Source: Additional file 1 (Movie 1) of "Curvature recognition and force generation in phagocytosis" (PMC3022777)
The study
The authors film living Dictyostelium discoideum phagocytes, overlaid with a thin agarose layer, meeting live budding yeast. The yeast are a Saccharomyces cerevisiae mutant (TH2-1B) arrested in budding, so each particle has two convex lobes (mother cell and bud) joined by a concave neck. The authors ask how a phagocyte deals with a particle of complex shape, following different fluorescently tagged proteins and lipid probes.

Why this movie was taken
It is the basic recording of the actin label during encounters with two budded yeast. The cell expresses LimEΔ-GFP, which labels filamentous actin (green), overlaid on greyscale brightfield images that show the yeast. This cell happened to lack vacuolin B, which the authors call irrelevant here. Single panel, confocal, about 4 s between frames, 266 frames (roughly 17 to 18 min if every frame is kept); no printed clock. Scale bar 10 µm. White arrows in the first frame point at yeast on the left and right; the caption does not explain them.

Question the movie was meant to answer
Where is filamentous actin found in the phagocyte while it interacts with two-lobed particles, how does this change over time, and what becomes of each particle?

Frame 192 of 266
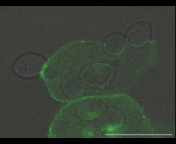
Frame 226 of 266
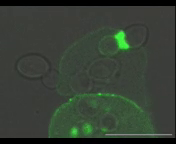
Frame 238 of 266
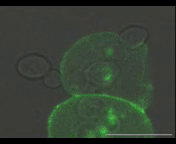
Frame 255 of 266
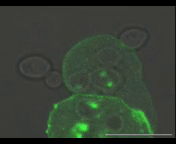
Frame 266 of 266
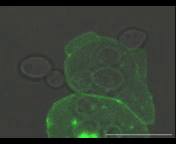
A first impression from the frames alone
Lobes part inside a dense collar and the outer lobe then changes orientation, as expected after mechanical cutting. Seen: the third collar fills the neck as an hourglass (220-228). Afterwards the outer lobe rests on a smooth cortex with its long axis turned, and cytoplasm lies between it and the swallowed lobe (243-258). My earlier measurement put the increase in lobe spacing before actin loss, so constriction may act while actin is dense. Established: a yeast wall is stiff, so breaking a neck would need considerable force. Inference: the neck might instead be a finished but unseparated septum, so the cell may be pulling apart two already separate yeast. Neither lobe visibly loses its outline, which would fit that.

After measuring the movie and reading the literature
Yeast halves part before actin clamp dissolves
In the one severing measured closely here, an amoeba holding a two-lobed yeast by its waist in a dense actin collar ends up with the halves about one micrometre further apart and turned relative to each other, and only then does the collar dissolve.

What cannot be tested comes first. No file here tells whether a living yeast neck was cut or a finished septum peeled, whether collar constriction or whole-cell pulling supplied the force, or whether a bridge ran outside the optical section.

The event is known. The paper states that the cell severs this yeast and takes in one portion, and plots both lobes (Fig 1). The added claim is that the lobes part while the collar is still dense and that the outer lobe turns.

In this movie's single severing (1 of 1) that holds, with the order corrected. While intact, the particle's lobes were 24.1 ± 0.9 px apart and never above 26.1. At frame 231 they are 31.7 px apart with the collar signal undiminished; the signal falls from 232 and is gone by 235-236. The outer lobe's turn is mostly complete before that, and a second method agrees. The firm lead is short: about 4 s before decline begins and 16 s before the collar is gone. The earliest turning, at 226-228, lies within the roughly 12° scatter of the intact particle, and the collar is partly saturated, so I do not lean on it.

Movie 2 gives a second event: the outer lobe swings off at frames 150-152 and actin fades over 153-156. Its spacing increase is small and its ellipse fit poor, so this rests mainly on the images. Fig 2a of the paper shows the same moment. Fig 6a gives a third, as stills: separated at 40 s with bright actin at 40-45 s. Movie 11 cannot be timed. Fig 5c goes partly against a rule: the yeast is severed within about 36 s without a long-lived dense collar.

So the order is 2 of 2 usable movies plus one still series. The paper states the reverse for failed attempts, where actin disassembles before release, and I did not find it stated for severing, although its figures show it.

Cutting is only partly supported. The collar's waist narrows, but the inner lobe moves about 7 px while the outer centre hardly moves, so traction with the collar as a clamp fits as well. Intact outlines, the mnn1 mnn2 wall background and the quick severing in Fig 5c leave a weak septal link open.

Macrophage work shows actin rings squeezing beads and hyphae fracturing at septa. What remains new is a timing measurement of a published event.

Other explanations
1. Tilt or out-of-plane rotation (0.1). Against: tilt only shortens projected spacing; hiding 31.7 px as 24 px would need about 40° of tilt in all earlier attached phases (inference), though both lobes look in focus and abutting. For: the Movie 2 outer lobe changes outline as it turns, so some roll is likely there.
2. Already septated yeast pulled apart rather than a living neck cut (about 0.5 for the nature of the link). For: outlines stay intact, no visible lysis; Methods give strain genotype mnn1 mnn2, altered wall mannoprotein; the fast severing without a long-lived collar in Fig 5c suggests some links are weak. Yeast with incomplete septum digestion stay attached, in other mutants. Against: this particle stayed joined through one failed collar of its own and over 100 frames of contact. Not testable here.
3. Actin loss relaxes the cell and the lobes drift apart (under 0.1). Against: spacing changes before loss.
4. Cell traction on the inner lobe with the collar as clamp (about 0.4 as the force source). For: by 234 the inner lobe has moved about 7 px while the outer centre moved 1-2 px. The collar waist had narrowed by 224, before parting, which fits constriction, but the waist widths do not decide.
5. Tracking artefact from the bright collar (under 0.1). Collar pixels were masked and the turn was reproduced using only the sector away from the collar.

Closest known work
Nearest: the source, PMC3022777 (opened). Same event, outlines plotted, and the order is visible in Figs 2a and 6a. Left as new: only the measured timing and angle in one event and the explicit statement of order.
- PMC8585483 (opened): macrophages squeeze beads into dumbbells with an Arp2/3 and myosin-I actin ring; partial-eating attempts. Differs: beads are not severed; myosin-II rings present.
- PMC8053999 (opened): macrophages fold and fracture Candida hyphae at septal junctions with actin rings around septa. Differs: folding of hyphae, involves myosin II, no ingestion of one part.
- PMC7416115 (opened): Dictyostelium taking up budded yeast; no severing in the passages returned.
- PMC8466635 (opened): other yeast mutants that stay attached through incomplete septum digestion.
- PMC8616307 (abstract only): trogocytosis in unicellular eukaryotes.

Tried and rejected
- Inner-lobe tracking after frame 235: low scores, visible misplacement.
- Outer-lobe angle in Movie 2, frames 142-151: fit jumps to an inner contour.
- Movie 11 as a timing test: collar fades at about 200-216, brightfield only at 174 and 230-231 nearby.
- Movie 8 as a rigidity control: outer lobe not visible. A rigidity control comes only from the same particle's first collar and uncollared phase; the left yeast was not measured.
- Leakage or septation: no dye, cannot be run.
- First-collar spacing at 60-61: poor fit.
- Correction to my first draft: 8 searches were run, not 10.

